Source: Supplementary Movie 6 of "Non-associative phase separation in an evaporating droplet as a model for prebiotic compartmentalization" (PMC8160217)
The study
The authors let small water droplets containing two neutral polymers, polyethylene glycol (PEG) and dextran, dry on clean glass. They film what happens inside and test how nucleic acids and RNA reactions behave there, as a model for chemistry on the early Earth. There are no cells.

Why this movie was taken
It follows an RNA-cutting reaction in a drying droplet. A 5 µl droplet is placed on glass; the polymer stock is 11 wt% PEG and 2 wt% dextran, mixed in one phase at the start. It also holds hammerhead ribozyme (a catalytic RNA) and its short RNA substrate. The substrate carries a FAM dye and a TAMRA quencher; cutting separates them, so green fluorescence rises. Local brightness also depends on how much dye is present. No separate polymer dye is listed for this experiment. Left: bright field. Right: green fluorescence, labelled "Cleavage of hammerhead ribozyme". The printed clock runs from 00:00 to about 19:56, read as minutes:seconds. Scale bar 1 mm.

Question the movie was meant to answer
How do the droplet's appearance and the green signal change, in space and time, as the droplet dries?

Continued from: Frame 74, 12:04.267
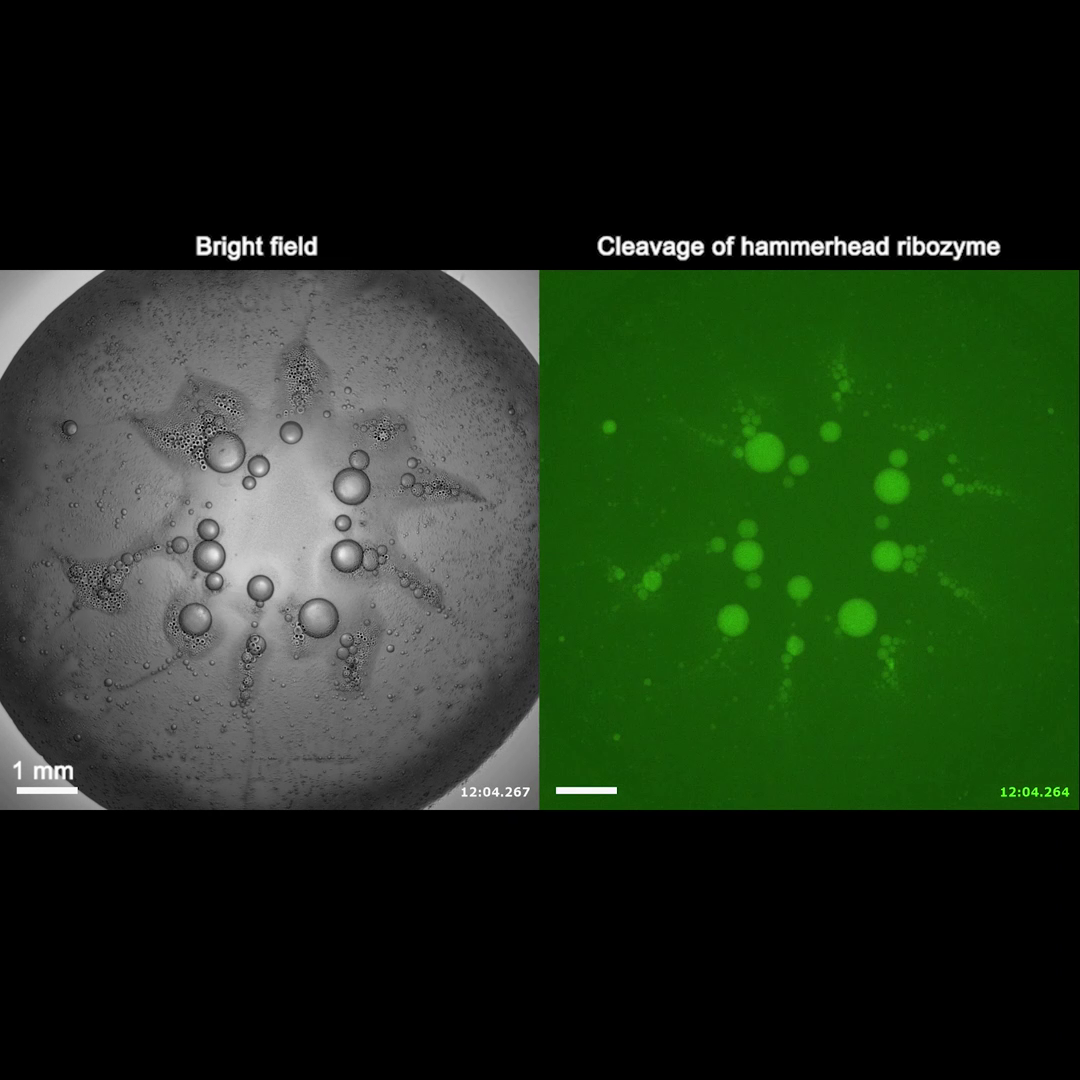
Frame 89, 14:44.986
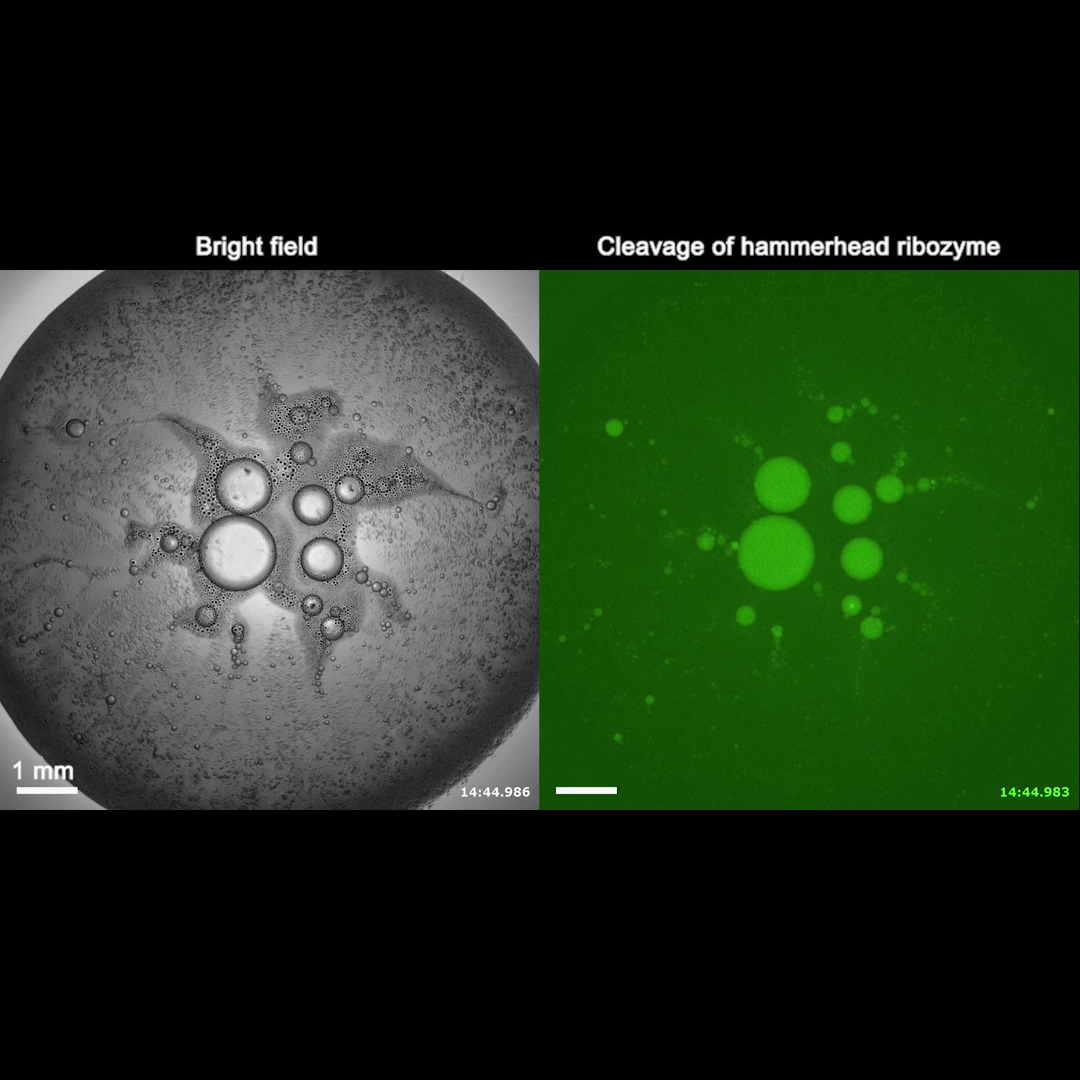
Dextran-rich droplets have closed in on the centre, and successive fusions have built one compartment about 1.25 mm wide, which holds somewhat over a third of the visible FAM signal above background. A touching pair fuses by 13:24. Its product then absorbs a neighbouring chain, is still egg-shaped at 14:24 and is round 20 s later, so these are still liquid. The formerly clear centre shrinks to a gap of about 0.5 mm, partly crossed by joined raft material. The rafts also move inward, so they are not fixed to the glass.

These giants must be strongly flattened discs, because they are more than ten times wider than the liquid's average depth; width no longer implies proportionally more light path. FAM is indeed similar across large droplets of different widths. Their contrast against the background edges up by about a tenth through the flicker, fitting retained and perhaps further gathered RNA, with cleavage possible but unproven.

Fine droplets become denser in the outer zone with little FAM, probably from continued demixing as water leaves.

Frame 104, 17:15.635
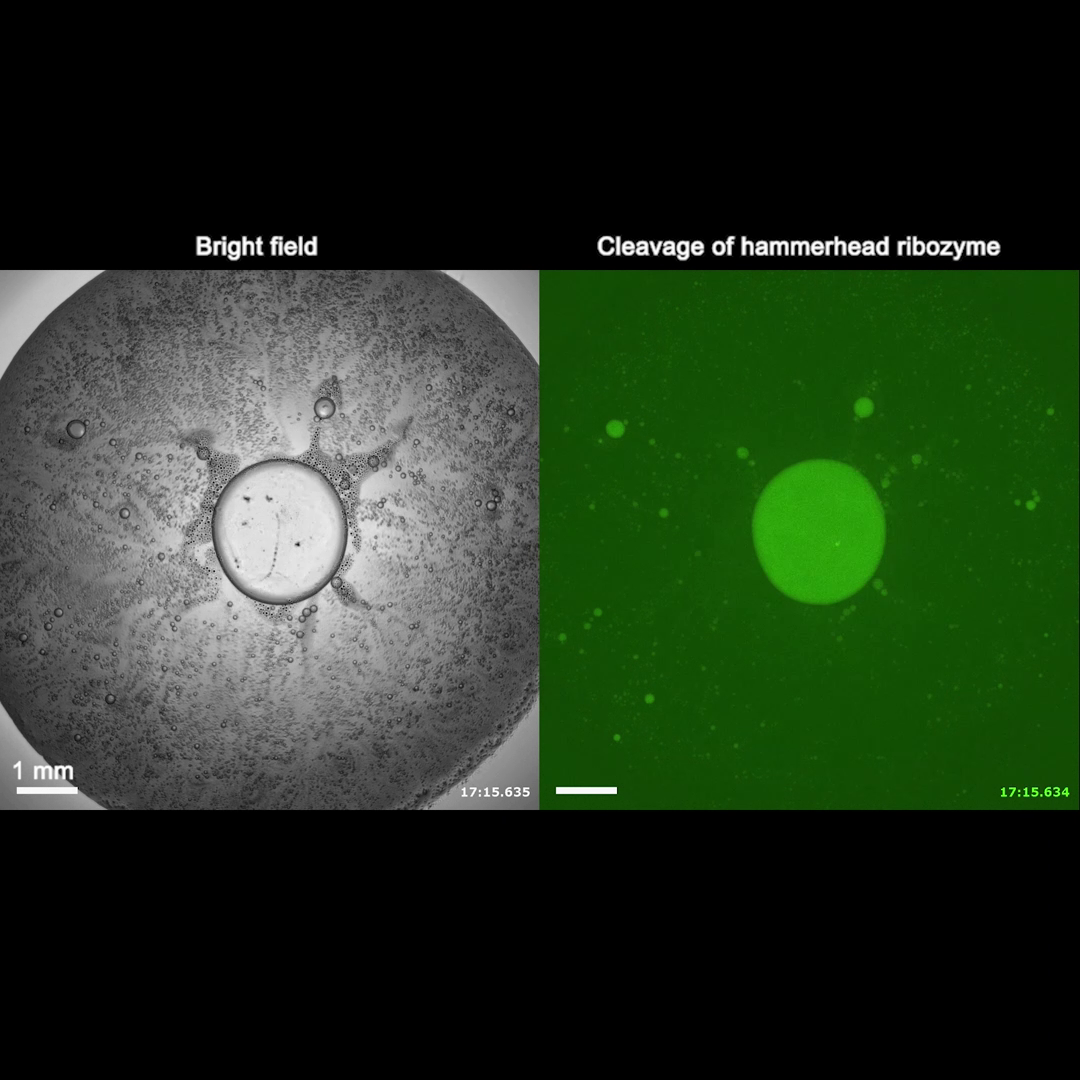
The dextran-rich droplets have now pooled most of their visible FAM-labelled RNA, over 90% of the signal above background, into one compartment about 2.2–2.4 mm wide, which fills the last of the central gap. The two largest fuse by 15:05, neighbours pair up by 15:35, and nearly all the big ones have joined by 16:05. Growth then slows as few large droplets remain nearby to absorb. A late arrival skews the compartment by 16:25. It is still not quite round 50 s later, so it remains liquid but relaxes slowly, probably because it is wide and increasingly viscous.

The compartment's area exceeds that of the large droplets it absorbed, while the rafts shrink back to its edge, so raft material is probably draining in, though flattening could contribute. A beaded line inside may be PEG-rich liquid trapped at a fusion seam.

FAM is even across the compartment. Its level hardly changes while the surroundings dim a little, so its contrast gains only about a tenth: fusion mainly pools RNA, with at most modest further concentration or dequenching. Cleavage remains unresolved. An outlying droplet barely moves or brightens, while fine droplets keep crowding the outer zone.

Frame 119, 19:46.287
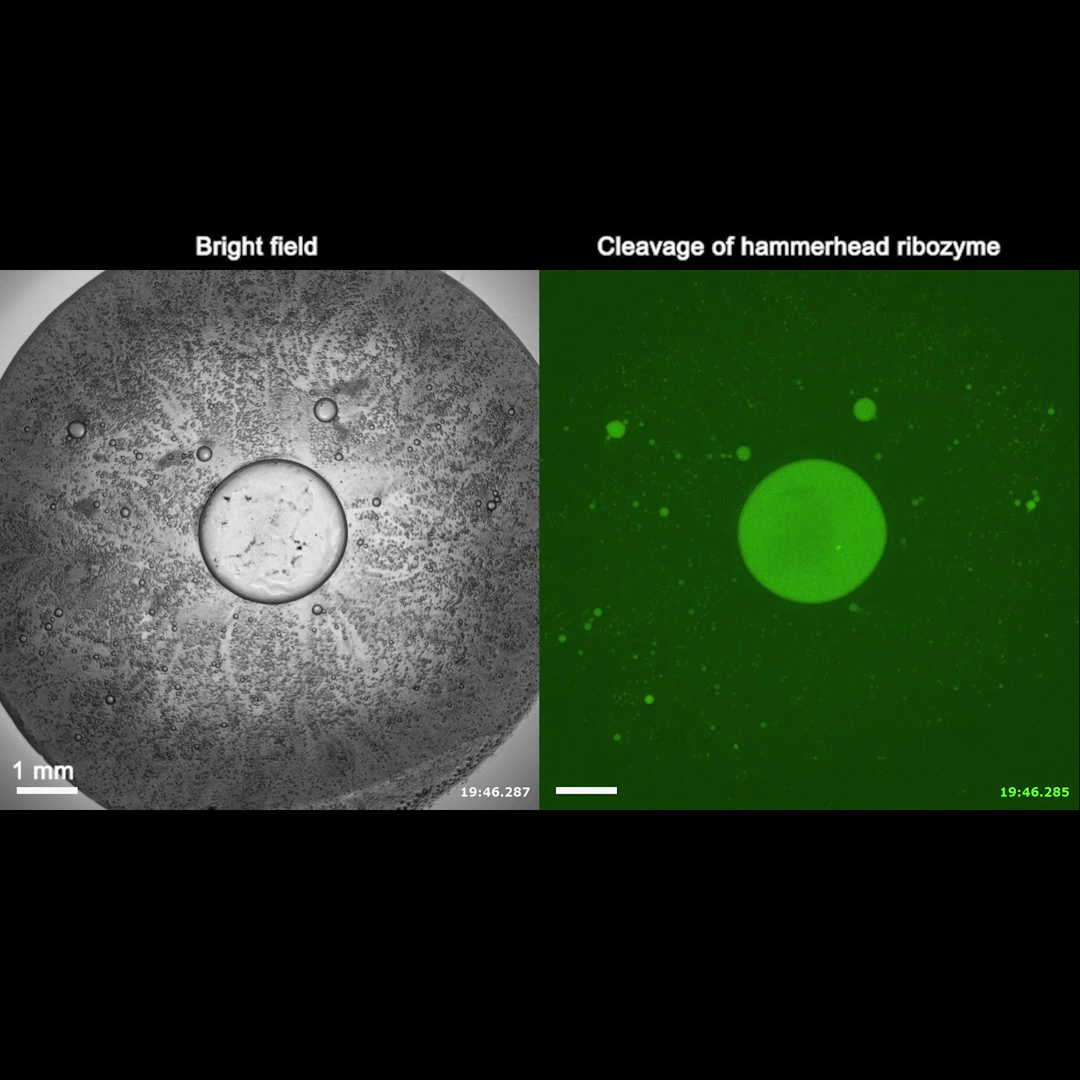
The dextran-rich phase has nearly finished gathering into one RNA-holding compartment. It rounds up by 17:45, confirming that it is still liquid, and widens from about 2.2 to 2.4 mm while its other axis stays near 2.4 mm. Most of this growth happens as the adjoining rafts shrink away, and it nearly stops once they are gone around 18:25–18:55. This supports raft drainage over continued flattening.

Small satellites near the compartment still merge and travel: one covers about 0.15 mm per 10 s to the edge and is gone at 19:46, presumably absorbed. Larger outliers barely move, so inward transport now works mainly close to the compartment and on droplets free of the glass. Fine droplets remain in the outer zone, parted by radial clear lanes, so much demixed material persists there without joining the compartment.

Inside, the beaded line breaks into separate beads, fitting trapped PEG-rich liquid. Dark, branching features then appear, probably gathered inclusions or a wrinkling surface. FAM in the compartment becomes slightly patchy but shows no sustained gain, whereas one stuck outlier brightens by roughly 15% above its surroundings and widens slightly. It may still be drawing in RNA and dextran locally. RNA compartmentalization is well supported, whereas cleavage would need an uncleavable-substrate or inactive-ribozyme control.

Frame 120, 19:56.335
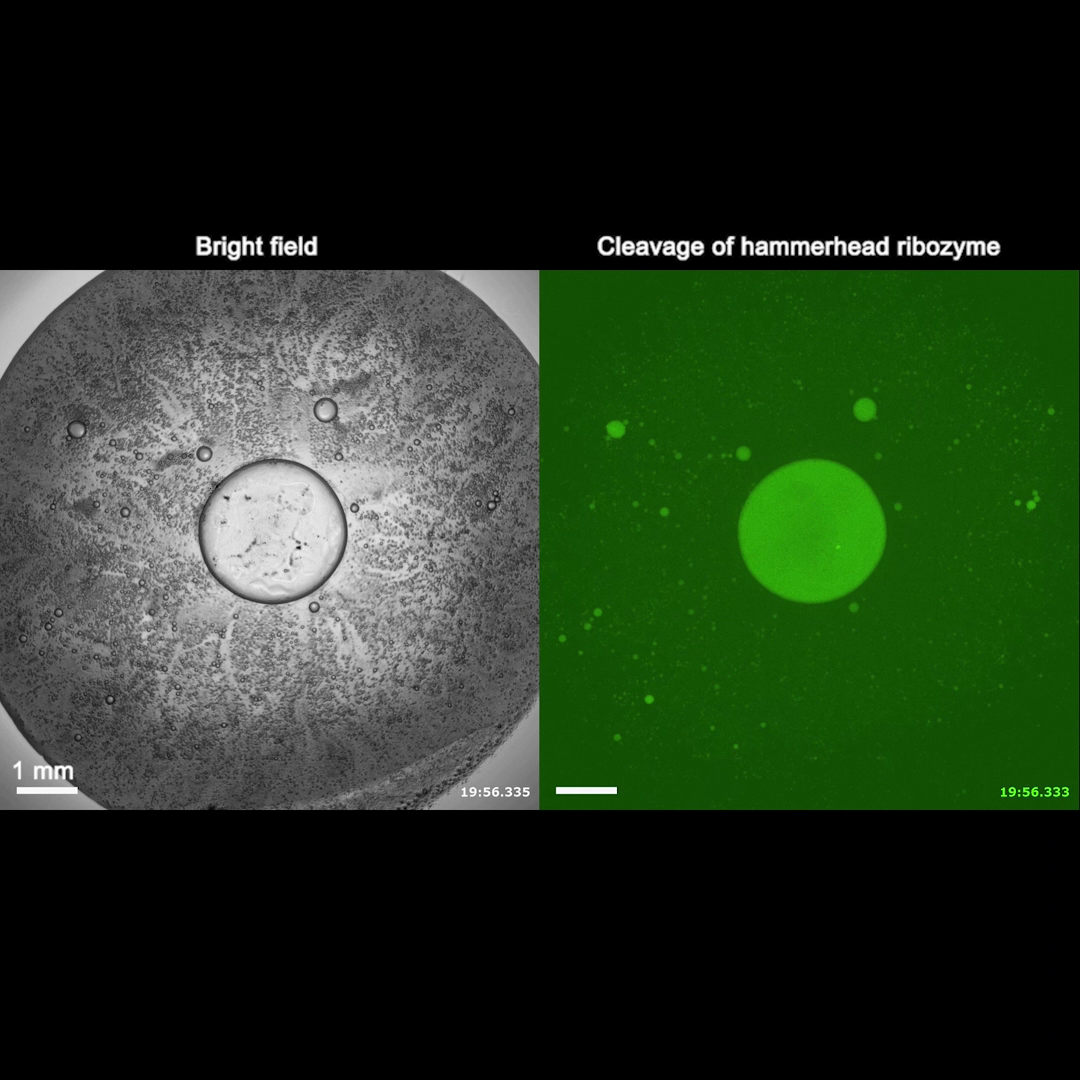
The dextran-rich phase is still feeding droplets toward its main RNA compartment at the end of the movie. One satellite, formed as a small cluster merged, moves nearly 0.4 mm in 10 s and stops about 0.05 mm short of the compartment's edge, not yet fused. Until the merger the cluster had stayed almost in place, again fitting release from the glass by fusion. A second, smaller droplet that was approaching the edge is gone by 19:56, so it has probably been absorbed. Larger outliers stay put and another nearby satellite only creeps inward, which suggests that local sticking limits transport as much as general thickening of the liquid does.

The main compartment hardly changes in outline and its dark inclusions persist. FAM rises more over bare glass than in the compartment, so the change is background and shows no new cleavage. Overall, drying has demixed the polymers and pooled most visible FAM-labelled RNA in one compartment, probably dextran-rich; whether that crowding sped up the ribozyme cannot be read from this signal alone.

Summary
Evaporation turns a mixed PEG/dextran droplet into RNA-holding compartments. Water loss raises polymer concentration until the phases separate, starting at the thin rim: droplets appear from about 00:30, while the edge is still spreading, and form a band by 02:00, while the centre stays clear. FAM-labelled RNA becomes visibly enriched in these droplets from about 03:00–04:30, which fits dextran-rich liquid, though neither phase is labelled here. An inward flow, possibly Marangoni-driven as in drying PEG droplets [PMC5428518], carries them along radial paths. They stick to the glass, bunch, fuse and often move off again after growing.

By 07:23 the largest droplets are about 0.3 mm wide, and by 12:04 about ten large compartments surround the shrinking centre. Between 13:24 and 16:05 these merge in succession, and raft drainage probably feeds the product until about 18:55. At 19:56 one liquid compartment, about 2.4 mm wide, holds over 90% of the visible RNA signal above background. Small satellites are still reaching it; a few outliers and many fine outer droplets remain separate. Ribozyme and substrate are probably crowded together there, but faster cutting is not demonstrated.

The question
The movie answers this partly. The spatial and temporal pattern is clear: uniform at 00:00, a peripheral ring of faintly fluorescent droplets at 05:02, larger inward-moving droplets at 07:23, about ten bright compartments at 12:04, and one central compartment at 19:56. FAM follows the droplets. Their contrast with the surroundings roughly doubles between 05:02 and 12:04, climbs by about a further 30% by 17:15, then levels off in the main compartment. What this means chemically stays open. Global brightness shifts also affect bare glass, and local brightness combines cleavage, dye accumulation, quenching and depth. The same study's RNA aptamer movie, with no cutting reaction, shows the same sequence of bright peripheral droplets pooling into one, so enrichment alone can produce this look. The movie therefore shows RNA compartmentalization and is compatible with cleavage, but cannot give its extent or rate.

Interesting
First, fusion seems to free stuck droplets, although it can first pull them back. A pair fused near 06:45, paused, then slid inward; around 08:00 and 09:00 large droplets joined the chains behind them, ended up about 0.3–0.4 mm nearer the rim, then returned. Growth may let flow overcome adhesion, pooling RNA, while stuck chains tug outward. Confidence is moderate. Track many droplets on glass of differing wettability, with tracer beads.

Second, compartments may differ chemically. The isolated rim droplet at 07:23 looks brighter than larger droplets nearer the centre, and a small outlier gains about 15% in contrast over the last three minutes while the main compartment stays level. RNA exchanges quickly between small dextran droplets and the liquid around them [PMC4141154], so local supply rather than sealed contents may set these differences; reaction extent or depth could also explain them. Confidence is low to moderate. Use confocal imaging with a cleavage-insensitive RNA dye, FAM lifetime, and inactive-ribozyme controls.

Third, fine outer droplets crowd the late droplet yet show little FAM. Late demixing may occur after local RNA has been swept inward, so timing could determine which compartments receive RNA; thinness or PEG-rich identity are alternatives. Confidence is low. Label both polymers and RNA, and image in depth.

